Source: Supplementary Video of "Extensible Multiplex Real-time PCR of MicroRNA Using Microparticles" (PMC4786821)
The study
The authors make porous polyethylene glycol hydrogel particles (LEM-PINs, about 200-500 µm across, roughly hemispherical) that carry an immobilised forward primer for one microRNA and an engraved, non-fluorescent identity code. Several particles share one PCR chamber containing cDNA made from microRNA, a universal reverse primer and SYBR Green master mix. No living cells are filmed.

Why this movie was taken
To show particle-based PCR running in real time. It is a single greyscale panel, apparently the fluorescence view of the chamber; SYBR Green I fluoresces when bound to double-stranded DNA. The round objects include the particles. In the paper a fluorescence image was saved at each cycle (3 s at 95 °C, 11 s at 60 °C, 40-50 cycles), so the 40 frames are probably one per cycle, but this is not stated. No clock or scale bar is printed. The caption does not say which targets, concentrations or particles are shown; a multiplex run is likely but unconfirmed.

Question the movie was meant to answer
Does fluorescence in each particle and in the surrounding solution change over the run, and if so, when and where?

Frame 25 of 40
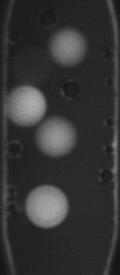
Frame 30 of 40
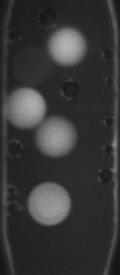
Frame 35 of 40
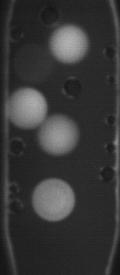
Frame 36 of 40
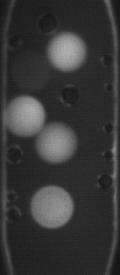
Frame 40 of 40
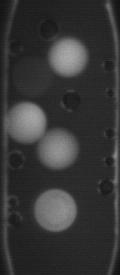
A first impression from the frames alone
The first gel to amplify loses signal from its inside after plateau and becomes flat-topped. Seen: after levelling off, the lower particle changes from a centre-bright dome to an even disc, and its centre ends clearly dimmer than at frame 21. The wall particle, which amplified next, keeps its dome and most of its brightness. Established: bleaching should affect similarly bright gels to a similar degree, and heat can detach tethered DNA. Inference: the lower gel loses anchored strands, fails to re-pair them, or loses dye preferentially where product was densest. A loss that depends on cycles spent at high product would mean late-cycle brightness depends on amplification history. It could bias any endpoint readout.

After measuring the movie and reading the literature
First-lit PCR gel fades and flattens after peaking
One of four gel particles that lit up in a single PCR run, the first to do so, later lost about a third of the brightness at its centre and went from a dome to a nearly even disc; the fading is already plotted in the paper, and the cause of the flattening is untested.

The tests that would name a cause (z-stack, dark cycling, fresh dye, supernatant, replicate gels) cannot be run on this single movie. What follows is one flattened gel out of four, in one run.

The movie is the paper's five-gel run, one frame per cycle. By position the lower gel carries the miR-9-3p primer. Its centre peaks at frame 19 and is 34% dimmer at frame 40, while rim/centre rises from 0.57 to 0.81. Nothing is clipped, the edge stays sharp, and walls and solution do not dim. Simulated blur pushes the ratio the opposite way, and three assumed display gammas leave the ranking unchanged. Aligned to their own peaks, the three other gels gain at most 0.04 in rim/centre over nine cycles, against 0.20, and fade less.

Several measurements cut against a simple "loss from inside". In frames 20-25 the disc mean is flat while the rim rises, so shape changes first without net loss; by frames 35-40 centre and rim fade together. The four quadrants flatten unevenly and the gel drifts, so tilt may contribute. General rim catch-up, my earlier explanation, fails too: after their peaks the other gels barely change shape.

The fading is ordinary and in print. Fig 3b shows miR-9-3p falling to about 0.76, and further alone, which argues against later gels drawing off dye. Untethered solution PCR fades comparably. In Fig 2d, for miR-9-3p alone, earlier curves end lower. So the reader is right that endpoint brightness depends on when a gel plateaued, but time since plateau at a steady loss rate is enough for that.

The mechanism is open. In Fig S9b two targets with nearly equal onset diverge, suggesting target or gel identity matters, yet replicates of one target also diverge. Tether loss has precedent on chips and counter-evidence for acrydite DNA in microspheres and in the paper's rinsed gels. A faint halo by the lower gel is matched by the top gel.

Nearest known is the hook effect (PMC6287529). Left as new is only the flattening of one profile, with cause unknown. A practical point: gels drift, so fixed measuring regions exaggerate late loss.

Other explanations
Loss of anchored strands or failed re-pairing, densest zone first (about 0.12). For: centre falls faster than rim to frame 35; endpoint tracks plateau age in Fig 2d; chip-bound DNA can lose nearly 60% in cycling (PMC11123353). Against: solution PCR fades too; acrydite-tethered DNA kept constant hybridisation to 30 cycles (PMC4957773); no band outside fully rinsed gels (Fig S5c), though single strands could be missed. Halo beside the lower gel rises to +2.6 grey levels, but the top gel reaches similar values: undecided.
Target- or gel-specific rate (about 0.5 as a contributor, overlaps with the best reading). For: at nearly equal onset miR-9-3p ends near 0.85 and miR-219-5p near 0.99 (Fig S9b). Against: replicates of one target differ as much (miR-143-3p about 0.97 against 0.70).
Dye competition (about 0.05). Against: singleplex fades more; decline continues after others plateau.
Tilt or sideways movement (about 0.1 as main cause, more as contributor). For: gel drifts about 14 px, a ring appears late, quadrants differ 0.76-0.84. Against: all quadrants flatten; radius stable.
Defocus (below 0.05): blur acts the other way.
Low-melting product (below 0.05): miR-9-3p product melts highest of four, about 79 C.
Quenching, inner filter, bleaching of dye in the thick centre: untested.

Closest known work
Nearest: PMC4786821 (source, opened): same gels and decline, no profile over time. PMC6287529 (opened): negative plateau slope, the hook effect, including intercalating dyes; mechanisms differ by chemistry, and for hydrolysis probes it is called unknown, with photobleaching or requenching suggested. No gel and no spatial data. What is left as new: the flattening of one gel's profile during that decline.
PMC5749795 (opened): PIN gels with SYBR whose fluorescence falls over cycles as primer-supplimer duplex is lost; early cycles, not amplified product.
PMC11123353 (opened): heat loss of immobilised DNA on an aminated chip; different chemistry.
PMC4957773 (opened): acrydite DNA in microspheres stable to 30 cycles; argues against tether loss.
PMC9857651, PMC11948052 (opened, passages only): related PIN particles; no plateau flattening found.

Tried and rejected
Clipping, progressive defocus, lamp dimming, display gamma as the source of the difference, dye competition, low-melting product. My own first reading that every gel's rim catches up after plateau was dropped after alignment. Halo test for released strands inconclusive. One script failed on a format error, rerun as a check. Eight searches found no report of post-plateau flattening in a PCR gel; two searches unused.

